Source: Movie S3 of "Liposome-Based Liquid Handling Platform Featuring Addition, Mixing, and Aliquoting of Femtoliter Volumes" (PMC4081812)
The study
The authors work with cell-free giant unilamellar vesicles (GUVs, typically 5 to 10 µm in diameter), made by water-in-oil emulsion transfer. The membrane is mainly the phospholipid POPC, with added cholesterol. The vesicles enclose an inert polymer (20 kDa polyethylene glycol, 4 mM) and sugars, with glucose outside for osmotic balance. Electric pulses are used to act on vesicles that touch each other.

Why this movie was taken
It belongs to the tests of how ambient temperature affects vesicles after electrofusion treatment. The set-up was in a cold room at 4 °C, and a conventional hand-made chamber with copper-tape electrodes was used instead of the microfluidic channel. It is a single brightfield view with no fluorescent marker shown; round outlines are vesicles, some out of focus. No clock or scale bar is visible in the supplied frames; frame interval, playback speed and exact pulse time are not given. Many frames are repeats (1118 frames).

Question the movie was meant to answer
At 4 °C, how do the shape of the vesicles and the contacts between them change over time, if at all?

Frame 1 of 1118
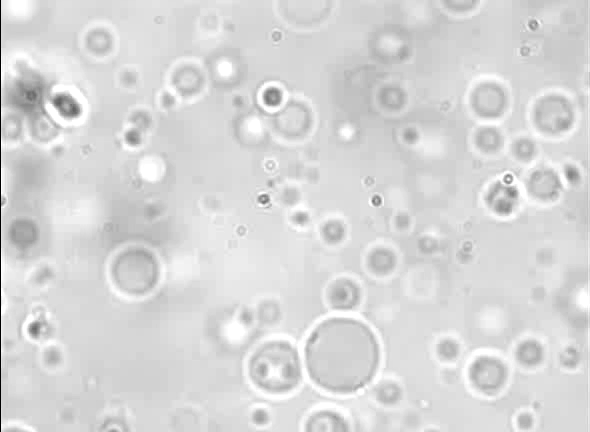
These are cell-free compartments: each giant vesicle is a bilayer of mostly POPC, plus cholesterol, enclosing PEG and sugars, with glucose outside balancing the osmotic load. POPC melts near −2 °C, so the membrane should still be fluid at 4 °C, though more viscous than at room temperature. In other electrofusion work, a field charges the membranes, and a strong pulse opens pores where two bilayers touch, letting them reseal as one. Fusion adds both areas and volumes, and two spheres hold more membrane than one sphere of their combined volume needs. That surplus allows elongated or budded shapes, and encapsulated PEG is known to favour budding. The experiment probes whether cold alters or slows this remodelling.

At present the vesicles look relaxed and separate. The in-focus ones are round, as expected for membranes without much slack, and many float free. The largest vesicle abuts a smaller one at its side and another above it, but each keeps its own curved outline, with no visible neck or shared lumen. The side neighbour encloses smaller bodies, probably inner vesicles or lipid trapped during emulsion transfer. Close contact alone cannot show adhesion or hemifusion, and nothing here reveals whether a pulse has already been given.

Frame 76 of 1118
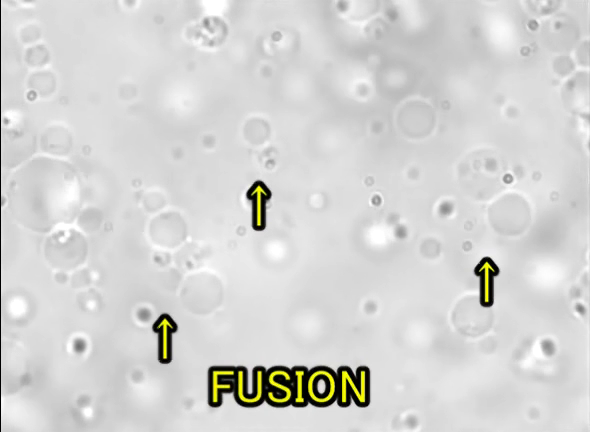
The vesicles are being gathered into contact, most likely by an AC alignment field. In such a field vesicles polarise, and their induced dipoles attract end to end, forming "pearl chains". After a nearly static start, with only the inclusions inside the large vesicle's neighbour shifting, most vesicles drift together, probably through bulk flow or stage movement. Over the same period, they link into roughly parallel chains, and that neighbour swings from beside the large vesicle to a position more in line with it. Drift alone would not produce this shared orientation. The large vesicle and some chain members now look slightly flattened where they touch, so their membranes are pressed together.

The authors' FUSION label and arrows mark selected contacts, perhaps as the pulse is given. At those I can resolve, such as the pair on the right, two outlines remain, so I cannot yet confirm a shared lumen. The paler outlines largely reflect focus, not membrane loss.

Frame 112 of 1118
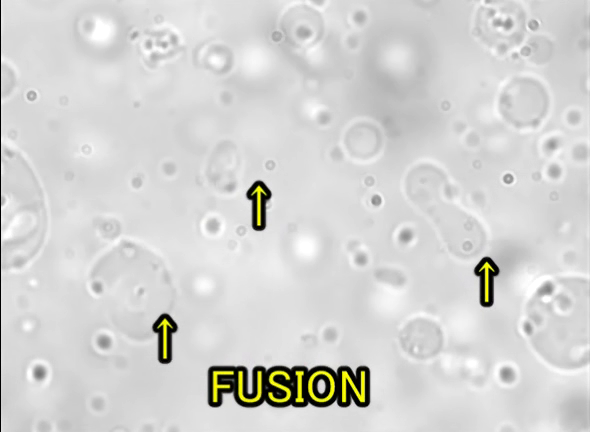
The cold has not prevented electrofusion: the bilayers fuse quickly, then the new vesicles reshape more slowly. Just after the label, the borders at the contacts vanish together in chains across the field. The marked chain on the left becomes one tapered body, then a rounder vesicle with an inner vesicle inside. The large vesicle merges with the partner below it, and their tall product drifts to the left edge, where part of it, with a bright inner body, stays in view. Such abrupt, simultaneous merging fits a pulse opening pores at the contacts, though the pulse itself is not visible.

The right-hand pair acquires a common outline, first as a compact two-lobed body, then as an elongated dumbbell with a waist. Because it lengthens after joining, surplus membrane probably drives the shape, helped by PEG, whose chains gain free volume when the membrane buds. An incompletely widened fusion neck or rotation could contribute. In the central product, a clear round vesicle takes in its small granular partner; the granules stay at one end as it elongates. A nearby isolated vesicle stays round, so cold alone does not explain the deformation. No bud has visibly pinched off.

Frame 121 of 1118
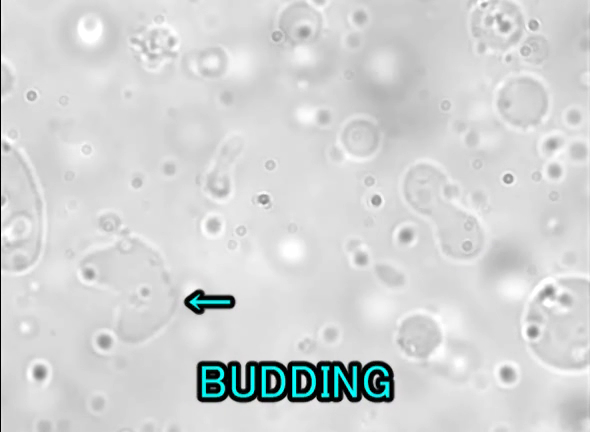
The fused vesicles are now spending their surplus membrane on lobes, the early stage of what the authors label BUDDING. The left-hand product goes from irregular to angular, then its side caves in between two lobes, giving a bent, kidney-like outline. An inward curve like this needs a slack, fluid bilayer, since tension would pull it round. The slack comes from fusion itself, perhaps increased if contents leaked through pulse-opened pores. PEG probably favours the lobed form by the free-volume effect already described.

The central product draws out into a pear shape with a slender end, while the right-hand dumbbell barely changes and keeps its waist, so the products remodel at different rates. Their long axes point in different directions and nearby single vesicles stay round, which argues against a shared flow or residual field as the main cause. At 4 °C the membrane therefore still deforms readily, but the lobes remain joined and none has visibly separated.

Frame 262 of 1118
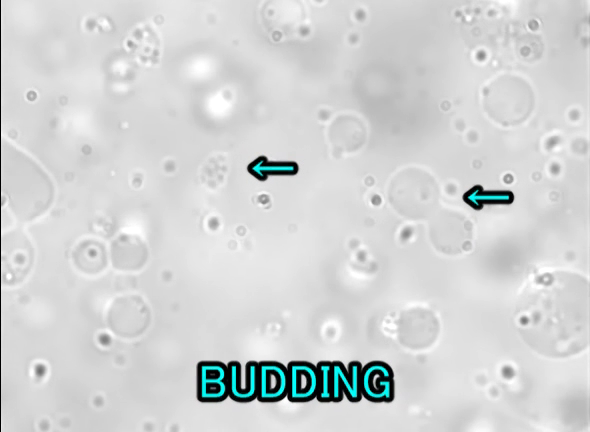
The fused membranes are now dividing their shared volume into near-spherical compartments, so budding proceeds at 4 °C. The left-hand product changes fastest: its bent body soon pinches into two round vesicles and an elongated remainder, which then rounds up with a small body between. Afterwards these spheres barely change, as if most of the slack has been spent. The right-hand dumbbell follows slowly, its waist tightening until two nearly round lobes meet. At the left edge, the tall product of the large vesicle constricts late: both sides of its middle cave inward until the neck is too narrow to resolve, leaving a smooth upper lobe and an inclusion-rich lower one.

The central product narrows between its slender smooth end and its granular base. The smooth end then fades, probably tilting out of the focal plane, while the base remains as a rounded lobe packed with small bodies. These bodies were already at that end before budding began, so they are probably inner vesicles or trapped lipid brought in by the granular fusion partner, not new buds.

Rounder lobes gain free volume for PEG, which can repay the bending cost. Brightfield cannot show whether touching spheres have truly separated or remain joined by narrow necks.

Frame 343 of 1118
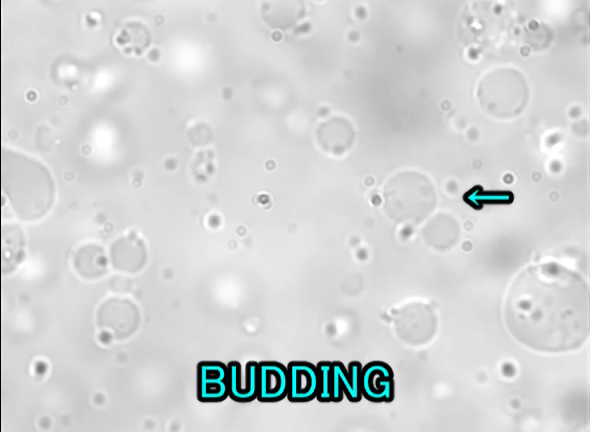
Budding is slowing as the fused vesicles settle into near-spherical compartments that stay side by side. The right-hand dumbbell completes the clearest change: its lower lobe loses nearly a fifth of its diameter while the upper one grows by roughly 5%, mostly early in the interval, and then the pair holds. A shift of focus would be unlikely to shrink one lobe and enlarge the other, so contents probably flowed through a still-open neck before it closed. Theory and experiments on dumbbell vesicles tie the relative size of the two spheres to the volume-to-area ratio [PMC7021675]: unequal spheres need less membrane than equal ones, so the split can adjust to the slack available.

The central product shows a smooth round body beside its granular lobe, most likely the slender end seen earlier, now rounded and tilting back into focus. The granular lobe keeps a common outline around its small bodies.

The left-hand spheres barely change, and the left-edge vesicle's two lobes stay pressed together at their neck. Touching compartments do not visibly re-merge: bare contact seems insufficient for fusion, while any thin tethers would be too fine to see.

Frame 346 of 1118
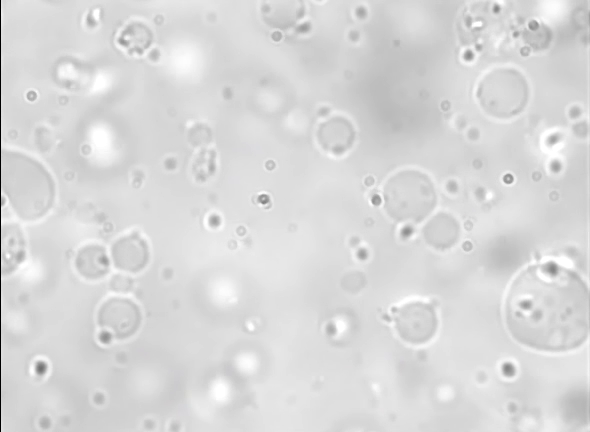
The budded products hold their shapes and contacts over this very short interval; the main change is that the authors' label and arrow have gone, which is not itself a change in the vesicles. The right-hand pair remains two rounded lobes side by side, and the left-hand spheres still touch around their small middle body. They neither round back into one vesicle nor drift apart, as expected if most of the slack is already stored in the lobes, with fine necks or weak adhesion perhaps keeping them together.

Only small internal motions stand out. The bodies in the granular part of the central product shift slightly within its common outline, as do those in the granular vesicle near the top left. This probably reflects thermal jostling in a fluid lumen and modestly favours inner vesicles over a cluster of separate spheres, although a slight focus change could look similar. So brief an interval cannot show whether these shapes are final or only slow to change in the cold.

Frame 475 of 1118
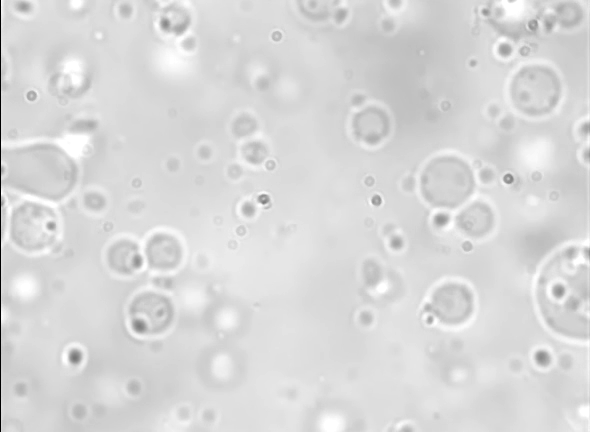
The budded assemblies at 4 °C keep their compartments and contacts as they drift. The left-hand trio keeps its small middle body, and the right-hand pair stays side by side with little change in size. Single vesicles travel along with them, so shared motion alone cannot prove that thin necks or adhesion bind the lobes. Still, nothing visibly re-merges or separates, as expected once most surplus membrane is stored in near-spheres.

The left-edge product drifts further into view and has not reached that state. Its smooth upper lobe is elongated, narrowing away from its rounded end, so this membrane still has slack. The inclusion-rich vesicle below is the lower lobe formed when the product pinched. The border between them looks flattened and both outlines persist; that fits lobes pressed together around a neck too fine to resolve, though a severed neck would look the same.

The central product's granular part changes from oval to rounder beside its smooth partner. It may have relaxed, but the partner fades and returns during the interval, so tumbling or a focus shift could explain it.

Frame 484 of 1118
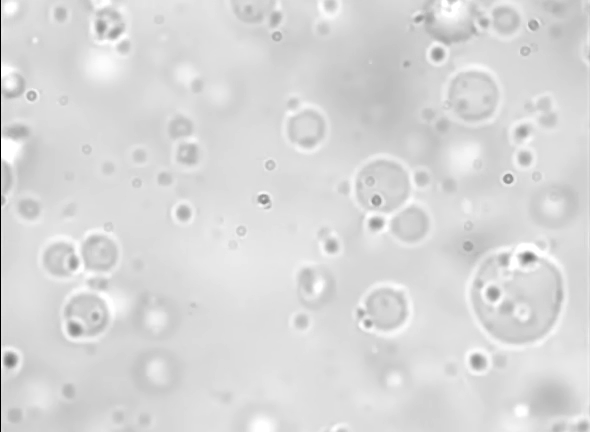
The budded compartments keep their shapes and contacts through a quick sideways excursion. Vesicles in different places shift together one way and then partly back, which suggests stage movement rather than vesicle migration. The right-hand pair keeps its spacing and near-round outlines throughout, and the left-hand trio, briefly carried out of view, returns with its small middle body in place. Strong shear would probably stretch weak contacts, so this is only a mild test of whether necks or adhesion join them. The dark spot now over the upper right-hand lobe stays fixed as vesicles pass, so it lies in the optical path and is not a new inclusion.

The large vesicle that has stayed partly visible at the right edge since the fusion stage now comes fully into view with several inner bodies and a slightly oval outline, so its membrane may retain some slack. It is distinct from the product of the first large vesicle, which lies at the opposite edge. Inclusions in the upper-left granular vesicle rearrange, consistent with a still-fluid lumen. The left-edge product is now mostly out of view, so its slow remodelling cannot be followed here.

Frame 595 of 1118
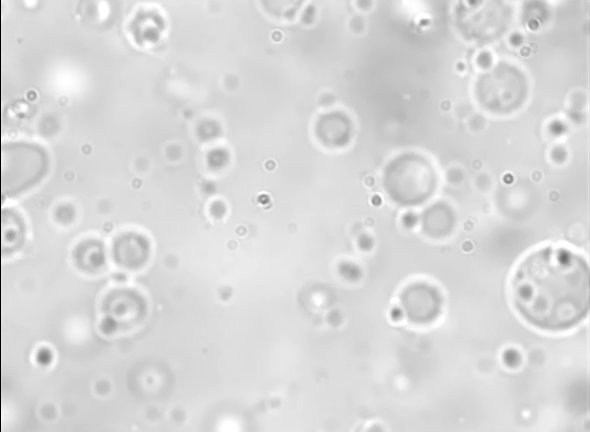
The budded assemblies still hold their compartments and contacts at 4 °C. The left-hand trio keeps its small middle body, now squeezed into a narrower gap, and the right-hand pair stays as two round lobes with a small dark body at their junction. Most outlines nearly vanish and then return together with a focus change, so that is not membrane rupture. With little slack left, the near-spheres have little drive to reshape, while re-merging would need their bilayers to be destabilised again.

The left-edge product drifts back in and is the exception. Its upper lobe, at first rounded, is drawn into a point beside a small dark body, with one flank turning concave, then relaxes to a blunt, tapering end. A tense membrane would resist that, so this lobe keeps surplus area; the dark body may be tugging on it through contact or a thin tether, or may simply mark the tip of a fluctuating bulge. Its inclusion-rich lower lobe stays in contact, with a border still visible between them.

Near the centre, a small oval body moves steadily away from a pale-centred vesicle. This could be separation, but the two look to be at different depths, so they may simply have overlapped while drifting.

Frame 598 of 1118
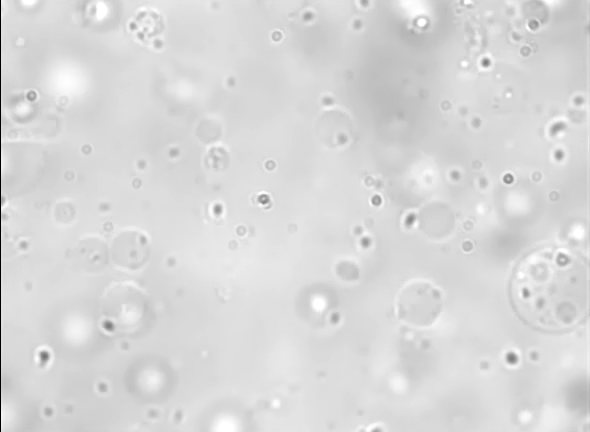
The vesicles probably have not reshaped here. Nearly all of them, and their inclusions, keep their positions while outlines change within a single frame, so an abrupt focus step is the best explanation. A POPC–cholesterol vesicle differs from its surroundings mainly in refractive index, so its outline fades when near focus.

At this new focal plane, the left-hand trio's two round bodies still abut above the third. The large vesicle has a thin, smoothly curved outline around several inner bodies in much the same arrangement, supporting a round, little-slack membrane containing inner vesicles.

The right-hand pair is less certain: the lower lobe and junction body remain, but the upper lobe's outline is lost in a bright blur. Another large vesicle above it, near the top right, also almost disappears. Rupture could do this, but so could depth, so only a return to focus would show whether that compartment survives.

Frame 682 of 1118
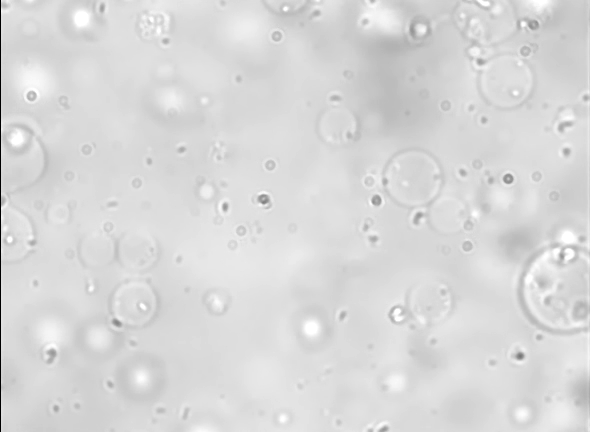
The budded compartments survived the focus step and still hold their shapes and contacts at 4 °C. The right-hand pair's upper lobe quickly returns as a smooth sphere touching the lower lobe, and the large vesicle near the top right also reappears. The rupture I left open is therefore ruled out for both. The left-hand upper pair stays side by side, with its round partner just below; their small middle body flattens into a thin bridge as that gap narrows. The central smooth and granular compartments show two round outlines still in contact while they are sharp enough to follow.

Many outlines then fade gradually while their sizes hold, so slow depth drift explains this better than leakage or membrane loss. With little slack, these near-spheres have little reason to reshape. The left-edge product's upper lobe still tapers toward its inclusion-rich lower lobe, but their junction lies at the edge of view, so whether the lumens connect cannot be judged.

A bright small body beside the round vesicle below the right-hand pair moves slowly from apparent contact to a small gap. A weak attachment may have loosened, or the two may simply be drifting at different depths. Small shifts among the largest vesicle's inner bodies suggest its lumen remains fluid.

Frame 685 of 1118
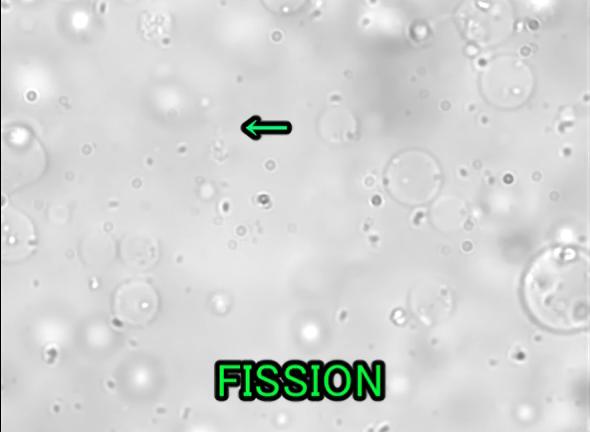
The vesicles hold their shapes and contacts over these few frames; what is new is the authors' FISSION label, with an arrow toward the central product. Fission goes beyond budding: a neck narrows to a tiny channel, then its bilayer must be severed and resealed as two closed membranes. For two spheres joined by a closed neck, theory suggests that separating releases curvature energy, but breaking the neck passes through a state with small pores in both membranes, a barrier that lets necks persist [PMC7021675].

No such cut is visible here. The granular bodies beside the arrow keep almost the same arrangement and can be followed from the central product's granular lobe, but its smooth partner has become too faint to show whether the two still touch. The label may therefore announce an event still to come, or one hidden by focus. The left-hand pair pales without changing size, consistent with continued depth drift, and the right-hand pair still touches.

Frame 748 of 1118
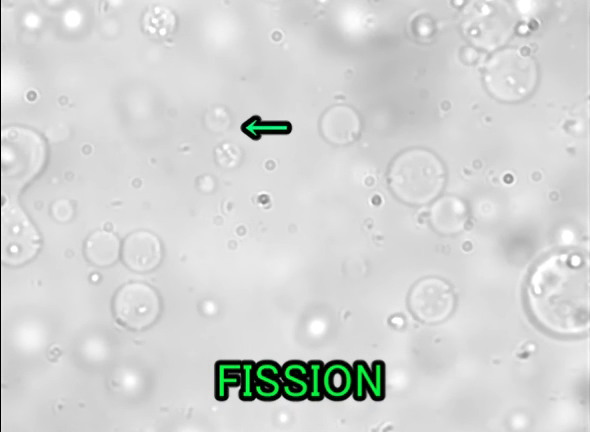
Fission now has better support: the central product's two compartments look separate. When focus sharpens partway through, its smooth and granular vesicles reappear, each with its own round outline and slightly further apart than when they last touched; the gap then widens a little more. The neck probably broke and both bilayers resealed while the membranes were too faint to follow. The cut itself is not visible, and a thin, unresolved tether cannot be excluded. With the outlines restored, the granular body looks like a vesicle containing inner bodies.

The left-hand trio also changes. The thin bright bridge left from its small middle body disappears after focus returns, and a narrow clear gap opens between the lower vesicle and the upper pair. The middle body may have slipped to another depth or detached, which would remove the link.

The left-edge product goes the other way. Its smooth upper and inclusion-rich lower lobes, which earlier met along a border, now share a continuous, waisted outline with no border across the visible part. The waist's visible side shifts outward while the lobes barely move, so a neck that was never severed has probably widened, although the dumbbell's far side is out of view and rotation could contribute.

The right-hand pair remains almost in contact, so products at 4 °C do not all reach fission together.

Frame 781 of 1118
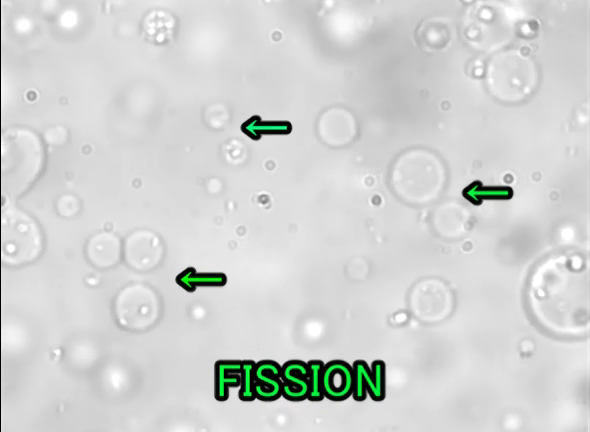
Fission now appears in more of the budded products, although not at every contact. The left-hand trio's lower vesicle, whose bridge to the upper pair has just vanished, moves slowly further away, so the neck was probably cut already and closed spheres are now drifting apart. The right-hand pair also loosens: its lower sphere moves a little away while both keep their size and round outlines, as expected if separation occurred without bursting. Authors' arrows mark both sites. An unseen tether could still link either pair, and no cut is visible.

The central smooth and granular vesicles move further apart and change their relative positions, which supports their independence. The trio's upper two vesicles stay pressed together, through adhesion or an uncut neck.

The left-edge product keeps an open waist without a visible border, but the notch looks deeper and the lower lobe rounder. That fits renewed constriction, rotation or a focus change better than further widening.

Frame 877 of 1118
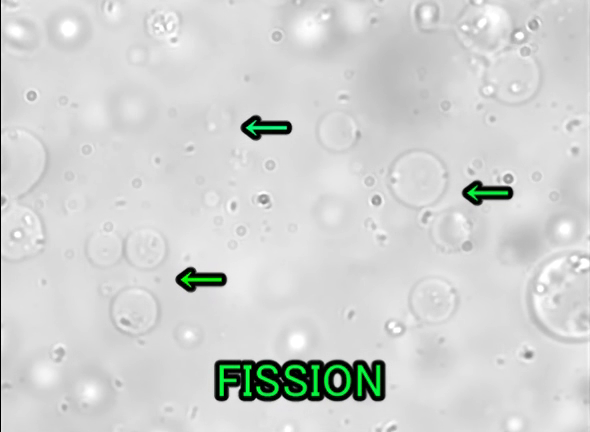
The separated vesicles are slowly moving apart, which strengthens the case for fission at 4 °C. The right-hand pair's lower sphere backs away until a clear gap holds only a small granular body, and the left-hand trio's lower vesicle also moves further from the upper pair. In both, the gap widens gradually while the spheres keep their sizes and round outlines. Closed vesicles drifting by weak flow, Brownian motion or settling would behave this way. In the authors' optical-tweezers movie of adjacent daughter vesicles, a lipid tube joins the two and draws the small one back over tens of micrometres after it has been pulled away. No such recoil appears here, so a taut tube is unlikely, although a slack one too thin to resolve could remain.

The trio's upper two stay pressed together although the same surroundings act on them, so adhesion or an uncut neck probably holds them. The left-edge product also keeps its waist without visibly dividing. Fission therefore remains uneven among products.

The central pair turns faint early with a focus shift, but its traces end further apart than before. Inner bodies keep rearranging in several vesicles, consistent with lumens still fluid in the cold.

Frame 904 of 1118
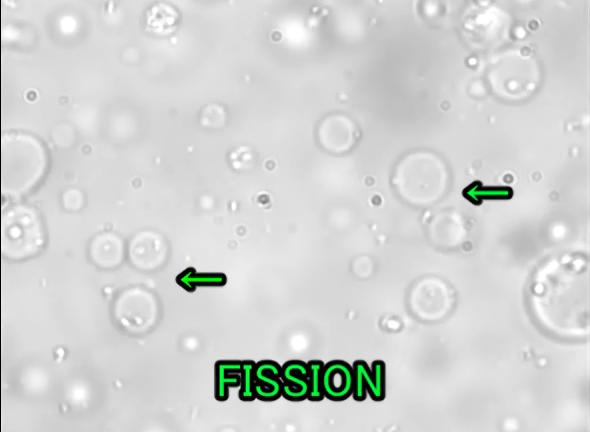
Fission of the central product now looks more secure, because its two daughters return as closed, round vesicles with a gap of nearly one vesicle diameter between them. They had been too faint to follow; a quick focus sweep reverses the contrast of most vesicles, then brings these two back. Faint traces already lay in the same places at the start, so the gap opened earlier rather than now. A loose, unresolved tether is still possible, but an open neck is hard to reconcile with this spacing.

The other separated products stay apart with little change in size, although the gaps beside the right-hand pair's lower sphere and the trio's lower vesicle narrow slightly, as wandering vesicles would. The separated vesicles still differ optically from the surrounding glucose, so they have probably retained much of their PEG and sugar and resealed without gross leakage.

The trio's upper two still meet, but with little flattening, which suggests a narrow neck or weak adhesion more than strong adhesion. The left-edge product's waist looks narrower, and a border begins to show across part of it, so this neck may be closing.

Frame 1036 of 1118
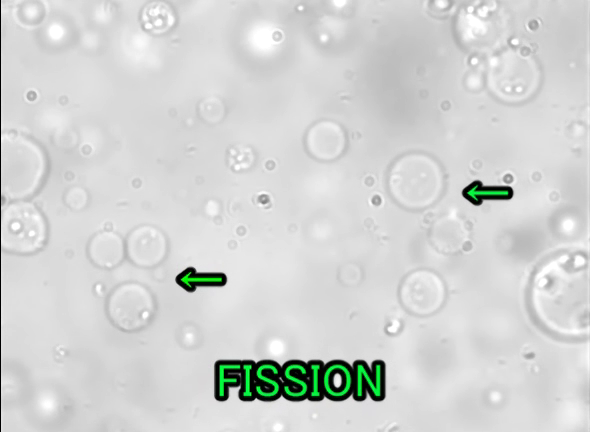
The vesicles have entered a slow late phase: the fission products stay apart as closed spheres, and none visibly re-merges. The right-hand pair's lower sphere fades with depth but stays round, and its gap from the upper one widens slightly. The central smooth and granular daughters also end further apart, while the trio's lower vesicle keeps its gap. Such small displacements fit closed vesicles carried by weak drift; once bilayers have resealed, refusion would require bringing them together and destabilising them again.

The left-edge product shows the main shape change: its open waist closes. Both lobes round up, and a dark border becomes continuous where their lumens had appeared joined, so the neck has shut or become too narrow to resolve. The far side lies out of view, and contact is kept, so this is constriction and not proven fission. That the neck could open widely and then close suggests it had not been severed.

The trio's upper two tilt slightly relative to each other early on, then hold contact without a gap. Pivoting while touching fits a small junction, either a narrow neck or weak adhesion, so fission remains unproven there. Inner bodies, such as those in the trio's lower vesicle, keep rearranging, so lumens remain fluid. Cold has therefore not prevented shape change or separation, though the outcome differs among products.

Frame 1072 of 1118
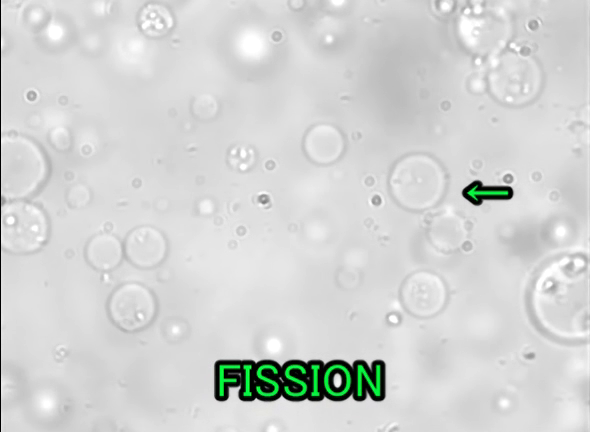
The late state persists: the fission products remain closed, separate vesicles, and the contacts left among the others neither open nor re-merge. The trio's lower vesicle keeps its gap and the central smooth and granular daughters drift a little further apart, whereas the right-hand pair's lower sphere moves back toward its partner without touching it. Such back-and-forth wandering fits weak flow and Brownian motion, with no sustained force driving the spheres apart, though a slack tether too thin to see could still limit one. Coming closer does not refuse them, as expected for intact bilayers.

The trio's upper two still touch, and the left-edge product's lobes still meet along their border, so fission remains incomplete or unproven there.

The small particles are more mobile. One beside the trio's lower vesicle climbs gradually toward the upper left one, and the granular daughter's inner bodies repeatedly change places within a steady outline. That supports a fluid lumen enclosed by a stable membrane at 4 °C. The loss of the left arrow is only annotation.

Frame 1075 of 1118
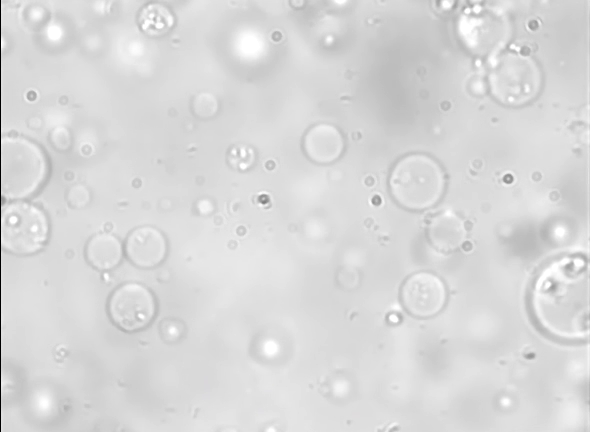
The vesicles do not visibly reshape, divide or re-merge over these few frames; the loss of the FISSION label and last arrow is only annotation. The central smooth and granular daughters, the right-hand pair and the trio's lower vesicle all keep their gaps and round outlines, as expected for closed bilayers with little slack and no remaining pulse to destabilise them. The trio's upper two still meet, and so do the left-edge product's two lobes along their border, so a narrow neck or adhesion remains possible at those contacts.

Only the smallest bodies move: the granular daughter's inclusions shift slightly within an unchanged outline, and a few free particles between vesicles change place. Thermal motion probably explains both, since small bodies diffuse faster than whole vesicles. So short an interval cannot show whether the remaining contacts are stable or just slow to separate at 4 °C.

